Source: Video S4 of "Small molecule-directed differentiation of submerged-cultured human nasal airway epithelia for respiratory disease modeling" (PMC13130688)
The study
The authors differentiate human nasal epithelial cells from brushings into cultures with basal, secretory and ciliated cells, either submerged on plastic or at the air-liquid interface (ALI) on transwell inserts, and use them to study airway diseases, including primary ciliary dyskinesia (PCD), an inherited disorder of airway cilia.

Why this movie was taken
It is one of a set comparing cilia in cultures from healthy donors and PCD donors with different genotypes. This one should be an ALI culture from a PCD donor with DNAH5 mutations; another PCD donor or the submerged format cannot be fully excluded. Single greyscale panel, apparently bright-field, with no coloured marker. High-speed video through a 40x objective at 37°C, at least 200 frames per second according to the methods; the printed clock runs from 0 to 2.518 s. About half of the file's 512 frames are distinct. Scale bar 50 µm.

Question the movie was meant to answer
Is there ciliary movement in this culture, and if so, where in the field and of what kind?

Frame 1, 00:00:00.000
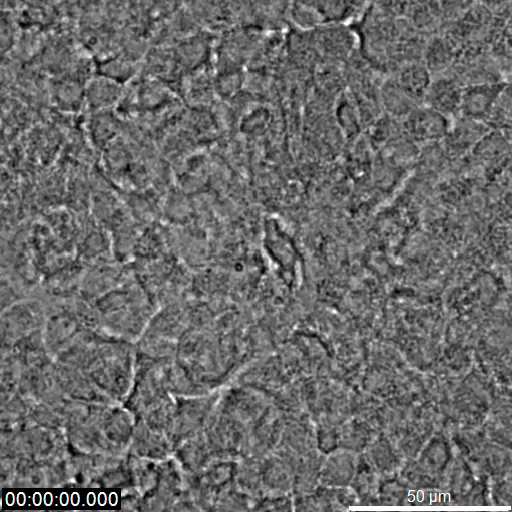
This is a human nasal airway epithelium seen face-on: a confluent sheet in which multiciliated and secretory cells reach the surface and basal progenitors lie beneath. In a healthy sheet, each multiciliated cell carries a couple of hundred motile cilia. Outer and inner dynein arms slide the axoneme's microtubule doublets, bending each cilium about 10 to 15 times a second at 37°C and sweeping mucus along. DNAH5 is a heavy-chain motor of the outer arm. In other PCD studies its loss usually leaves cilia present but immotile (three patients in PMC12310455), or with a weak, stiff flicker driven by the remaining inner arms. If this donor carries DNAH5 mutations, as seems likely, the 2.5 s recording tests how much movement survives; a normal beat would complete some 25 to 35 cycles.

The epithelium looks intact, its cells packed edge to edge with polygonal borders picked out by refraction, many roughly 10 to 20 µm across. Several cells have finely granular surfaces, which could be ciliary tufts seen end-on, microvilli or secretory granules; without a marker, I cannot tell which cells are ciliated. The small dark ring near the centre, about 2.5 µm wide, could be a particle on the surface or a vesicle inside a cell. One frame cannot show beating, so motility remains open.

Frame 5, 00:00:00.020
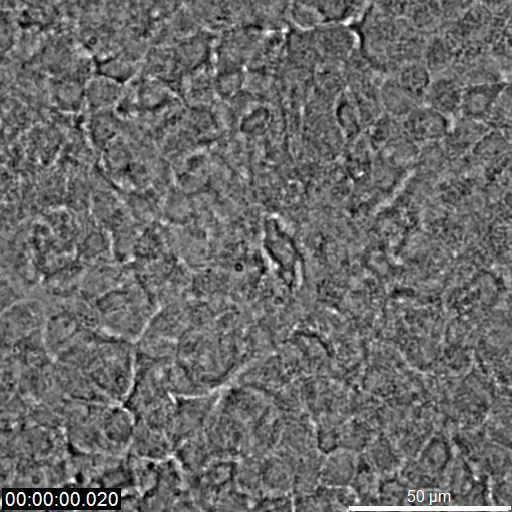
The epithelium shows no ciliary movement over these first 20 ms. The cell borders, the granular apical surfaces and the small ring near the centre all keep their shape and place, and nothing changes beyond faint, field-wide flicker. The interval covers about a fifth to a third of a normal 10 to 15 Hz cycle. A healthy tuft could sweep several micrometres in that time if caught in its fast effective stroke, so the granular surfaces, if any are tufts, are not making a vigorous stroke here.

This fits cilia that have lost outer-arm force, as expected if DNAH5 is mutated, but it does not establish that. Cilia pausing between strokes, a weak or slow flicker, or cells that never made cilia would look the same this early. The ring's stillness suggests no strong local flow, though it may simply be stuck to the surface. Several full cycles are needed to judge.

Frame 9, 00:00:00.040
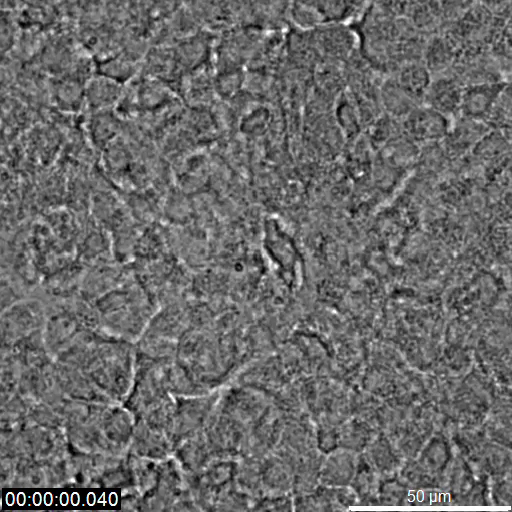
The epithelium still shows no ciliary movement at 40 ms. The cell borders, the granular apical surfaces and the central ring hold their positions, with only field-wide flicker that follows no cell or tuft.

This window spans roughly 40 to 60% of a normal 10 to 15 Hz cycle. A single healthy cell might be caught between strokes, but multiciliated cells across a culture rarely all beat in phase, so in a healthy sheet some tufts should by now have been bending. A field-wide chance pause is therefore less likely than it was at 20 ms.

Immotile cilia, as expected if outer-arm motors are missing, remain a good explanation. So does a lack of cilia in this patch, because stillness alone cannot distinguish the two. A slow or very small residual flicker driven by inner arms could also still escape notice, so a full cycle and more is needed.

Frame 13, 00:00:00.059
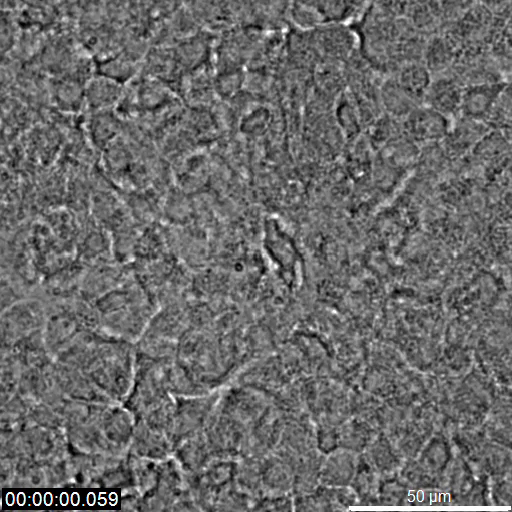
The epithelium remains still at 59 ms, with no cell bending or sweeping anything at its surface. The granular apical surfaces, including those in the close-packed cells around the central ring, keep the same texture, and the borders and the ring stay in place. What little changes is faint flicker that no cell sustains.

The recording now covers about 60 to 90% of a normal 10 to 15 Hz cycle. Images about 5 ms apart should catch a healthy effective stroke, which typically lasts a few tens of milliseconds or less, so a normal beat hidden between frames is unlikely. Normally beating tufts in focus here are therefore increasingly improbable. The stillness fits axonemes without working outer-arm motors, but equally fits cells that lack cilia or have them out of focus. A slow or low-amplitude inner-arm flicker is still not excluded.

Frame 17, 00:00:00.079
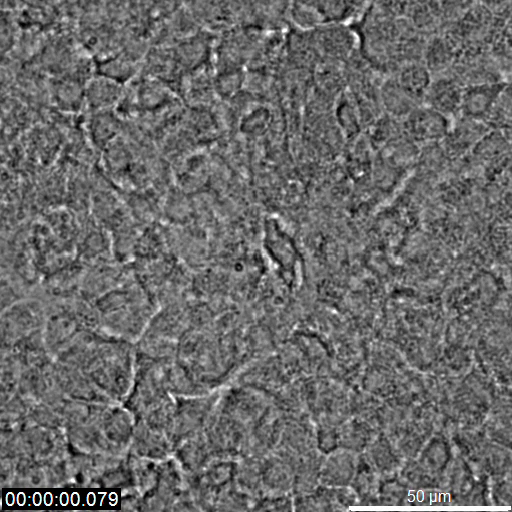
The epithelium still shows no ciliary beating at 79 ms, now about one full cycle for cilia beating at 12 to 13 Hz. The cells beside the most sharply outlined borders keep their granular texture from one image to the next, and neither those borders nor the central ring moves. A faint spot at the end of the bright-edged slit near the ring looks slightly clearer, but the difference is too close to the flicker to count as movement.

With a whole cycle sampled, a chance pause between strokes is now a poor explanation for the stillness of any normally beating tuft in focus. What remains is cilia that cannot bend, as expected if outer-arm motors are missing, or cells that lack cilia or hold them out of focus. A slow or intermittent inner-arm flicker could still emerge, since its cycle may last several times longer than this window.

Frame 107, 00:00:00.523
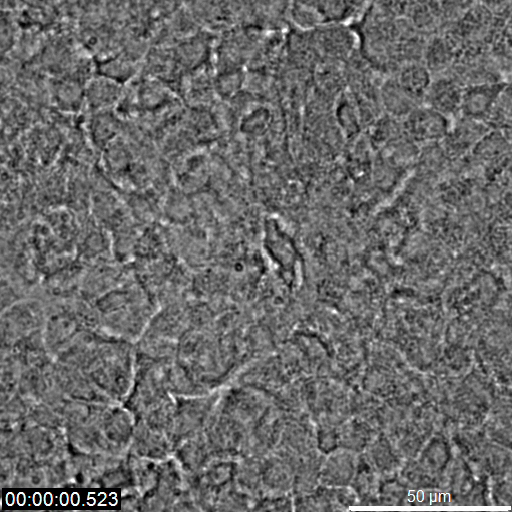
The epithelium still shows no ciliary beating at 523 ms, although healthy cilia would have completed roughly four to seven more cycles since 79 ms. The granular apical surfaces keep their texture throughout the interval and no border rocks or shifts beyond the flicker, so a sustained inner-arm flicker of visible amplitude, or a brief burst in focused cells, is now unlikely.

The sheet is not completely frozen. In one cell near the branching borders, a bright granule beside a round dark body shifts by about 0.6 µm, and a dark speck next to the oval outline beyond the far end of the slit begins to creep, by some 0.1 to 0.2 µm. These moves are small, confined to single spots and do not oscillate, so they are probably vesicles or granules shifting within cells, not cilia.

The ring near the centre has not moved. A free particle of its size, about 2 to 3 µm, should wander roughly half a micrometre in watery fluid over this time by thermal motion alone, so it is probably attached, held in mucus or inside a cell, and its stillness says little about flow. Immotile cilia still cannot be told from absent cilia.

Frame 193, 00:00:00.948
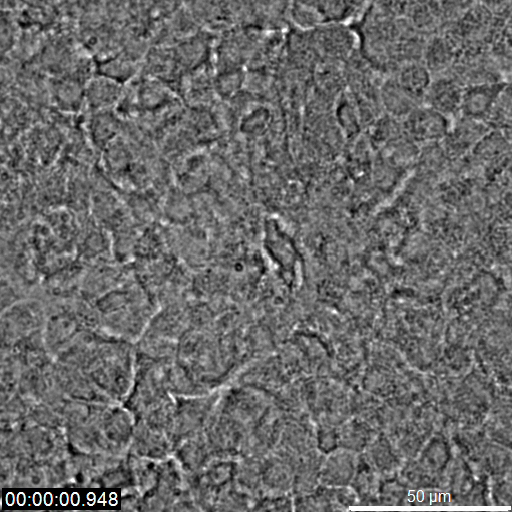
The epithelium still shows no beating by 948 ms, after time for about 9 to 14 healthy beats. The granular surfaces keep their texture and the cells around the branching borders below the central ring neither rock nor deform beyond the flicker. The ring and the small round body inside a cell beside one of those borders also stay put. Slow bending that had shifted a tuft to a new posture should show as a difference from 523 ms, and no tuft-sized area shows one.

The dark speck near the oval outline keeps creeping in the same direction, by another 0.2 µm or so, while the bright granule near the branching borders hardly advances. Such slow, one-way movement is what a vesicle in the cytoplasm might do, and is far too slow and local for a ciliary stroke.

The still borders say little about cells elsewhere: in a companion movie from this set, movement fades within about 5 µm of each beating cell, so cilia just outside this patch could beat unnoticed. Immotile cilia from lost outer-arm motors remain a plausible cause, but a ciliary marker would be needed to rule out absent cilia.

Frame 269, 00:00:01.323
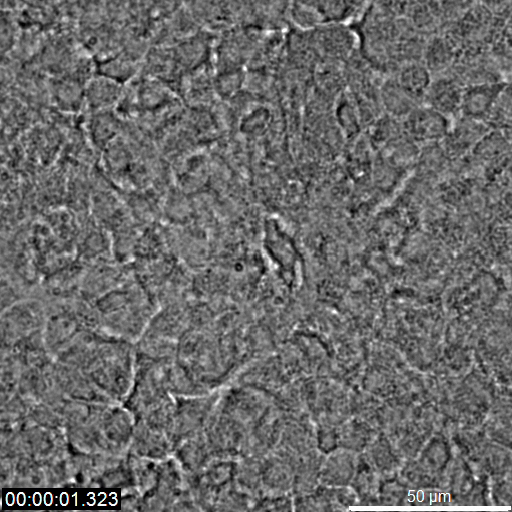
The epithelium shows no beating by 1.323 s, time enough for about 13 to 20 healthy beats. The cells along the branching borders below the central ring keep their outlines and granular texture, and the small body inside one cell and the ring hold their positions. No focused cell here shows a sustained beat or a burst, and no tuft has settled into a new posture.

The clearest movement of this interval is inside one cell: the bright granule near the branching borders hops about 1.2 µm, mostly after 1.1 s, to a spot beside a bright curved line. The dark speck near the oval outline creeps a further 0.2 µm. A hop followed by a pause would suit a vesicle carried by motors or jostled by thermal motion; the movie cannot tell which.

Immotile cilia would probably look frozen against this. An axoneme is stiff enough that thermal bending should move a cilium's tip by only tens of nanometres, too little to see here. The absence of beating fits lost outer-arm force without residual inner-arm flicker, but gives no sign that cilia are present. Cells without cilia remain an equal alternative.

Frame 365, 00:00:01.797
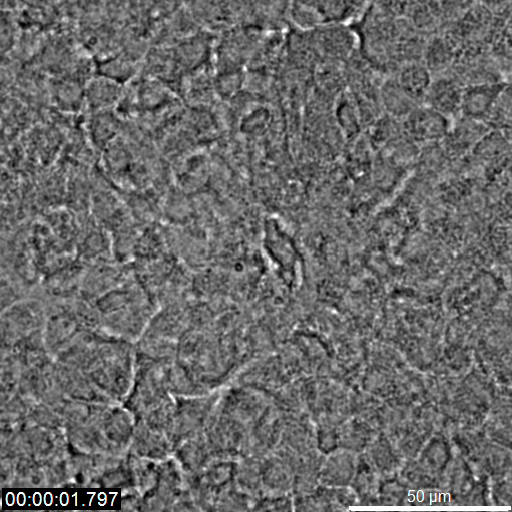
The epithelium still shows no beating at 1.797 s, with time for about 18 to 27 healthy beats. The granular apical surfaces look the same as at 1.323 s, and nothing among the cells along the branching borders exceeds the flicker. A slow flicker of around 1 Hz is also unlikely in focused cells, because even a rhythmic shift of a tenth of a micrometre or so across a tuft-sized area should have stood out.

The slow movement within cells continues: the dark speck near the oval outline creeps another 0.2 µm the same way, and the bright granule near the branching borders stays at its new position with slight jitter. Its earlier hop and pause, and the speck's steady drift, lack any ciliary rhythm and remain best read as granules in the cytoplasm.

The central ring still holds its place, though a free particle that size should by now have wandered about 1 µm in watery fluid, so it is almost certainly tethered or inside a cell. Loss of outer-arm force would explain the missing beat, but so would a patch without cilia.

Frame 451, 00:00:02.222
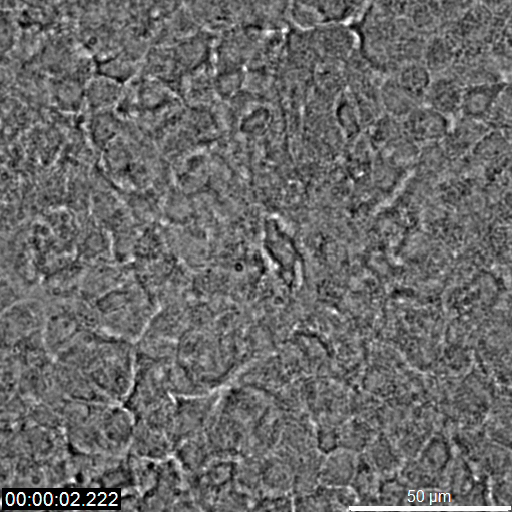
The epithelium remains without ciliary beating at 2.222 s, time enough for about 22 to 33 healthy beats. The granular surfaces, the branching borders, the small body inside one cell and the central ring match their state at 1.797 s.

Another explanation deserves mention: dynein needs ATP, so sick or energy-depleted cells would also hold their cilia still, whatever their genotype. The closely joined cells show no rounding or blebbing, which argues against gross damage. The dark speck near the oval outline is still creeping the same way, now by about 0.1 µm over this interval. If motors carry it, that cell has usable ATP, but slow drift or thermal motion could also explain so small a move. Lost outer-arm force in living cells remains plausible, as does a patch without cilia.

No sharp particle drifts across the surface to report flow. A faint, broad set of rings about 25 µm wide, some 18 µm from the central ring, has been shifting slowly in one sense. It is probably a body above or below the plane of focus; how far it moves cannot be measured, so it gives no usable estimate of mucus transport.

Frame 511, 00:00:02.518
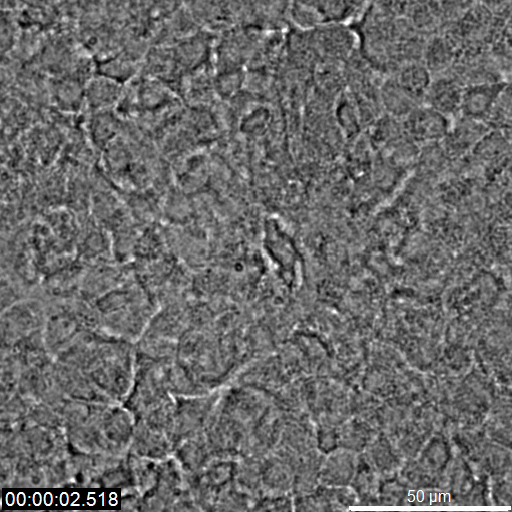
The epithelium ends the recording with no ciliary movement detected anywhere in the field across 2.518 s, enough for about 25 to 38 healthy beats. The granular apical surfaces, the branching borders, the small body inside one cell and the central ring match their state at 2.222 s. The only lasting changes in the sheet are within single cells: over the whole recording the dark speck has crept 0.6 to 0.9 µm and the bright granule about 2 µm, neither with any rhythm.

The answer for this patch is therefore neither normal beating nor a visible residual flicker, within the limits of focus. Beating was detectable with this set-up: companion movies taken as healthy cultures, imaged at the same scale and about the same frame rate, show it clearly. If these cells carry cilia and the donor has DNAH5 mutations, the inner arms alone are probably not producing a visible bend, consistent with the immotile cilia described in other DNAH5 patients (PMC12310455). The movie cannot establish that mechanism. Staining for acetylated tubulin and DNAH5 would show whether cilia are present and lack the motor.

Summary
The nasal epithelium is a closely joined sheet in which multiciliated cells, if mature and healthy, would beat about 10 to 15 times a second to move mucus. Outer dynein arms, which include DNAH5, supply much of the force, and inner arms help shape the bend.

From 0 to 2.518 s, time for about 25 to 38 healthy beats, this sheet shows no ciliary movement. The granular apical surfaces, the cell borders and the central ring keep their places throughout. Followed through the recording, no area as large as a ciliary tuft oscillates between about 1 and 30 Hz, and from 0.1 s on none shows a brief burst. Artificial rhythmic shifts of ±0.1 µm, and 0.1 s bursts of ±0.25 µm, added to this movie stood out clearly. A few specks inside cells do move slowly: one creeps 0.6 to 0.9 µm and another hops about 2 µm in all.

Cilia lacking outer-arm force would explain the missing beat. So would cilia that are absent or out of focus, or cells short of ATP. Without a ciliary marker, the movie cannot separate these.

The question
The movie answers the question partly. No ciliary movement is visible anywhere in the field, so there is no location or beat type to report. The companion movies that file order makes healthy controls show that beating would be seen: the submerged culture beats in scattered patches over about a quarter of the field, and the ALI culture over about four fifths, most often near 18 Hz. Beating was also clear in a PCD companion with cell outlines in focus, so focus alone is a weaker explanation, though not excluded. Motion smaller than about a tenth of a micrometre, or out of focus, remains possible.

The movie does not show whether cilia are present, or why they would be still. Other DNAH5 patients had immotile cilia (PMC12310455), and ALI culture turned mixed static and twitching cilia fully or nearly static in some PCD samples (PMC3934921), so stillness here need not mean the donor's own cilia never twitch. The result is compatible with DNAH5-related PCD but cannot diagnose it, and one patch cannot represent the culture.

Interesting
1. Many cells look 10 to 20 µm across, whereas beating patches in a companion movie are mostly 7 to 11 µm wide. This patch may be flattened, secretory or poorly ciliated, or the focus may lie below the apical surface. Confidence is low to moderate. Z-stacks with ZO-1, acetylated tubulin, MUC5AC and KRT5 would tell.

2. A bright-edged, lens-shaped structure about 24 µm long interrupts the sheet near the centre, with smaller ovals elsewhere. It could be a cell being extruded, a fold or a small gap; its shape holds throughout, but 2.5 s is too short to show extrusion. Confidence is low. Hours of time-lapse with a junction marker and a cell-death dye would test this.

3. The moving specks contrast with the 2 to 3 µm ring, which is firmly held. They are probably granules or vesicles in the cytoplasm, and if motors move them those cells have ATP, which would weaken energy failure as the cause of stillness. Confidence is low, as thermal motion could do the same. Tracking labelled vesicles before and after ATP depletion or microtubule loss would test it; added fluorescent beads would measure flow.

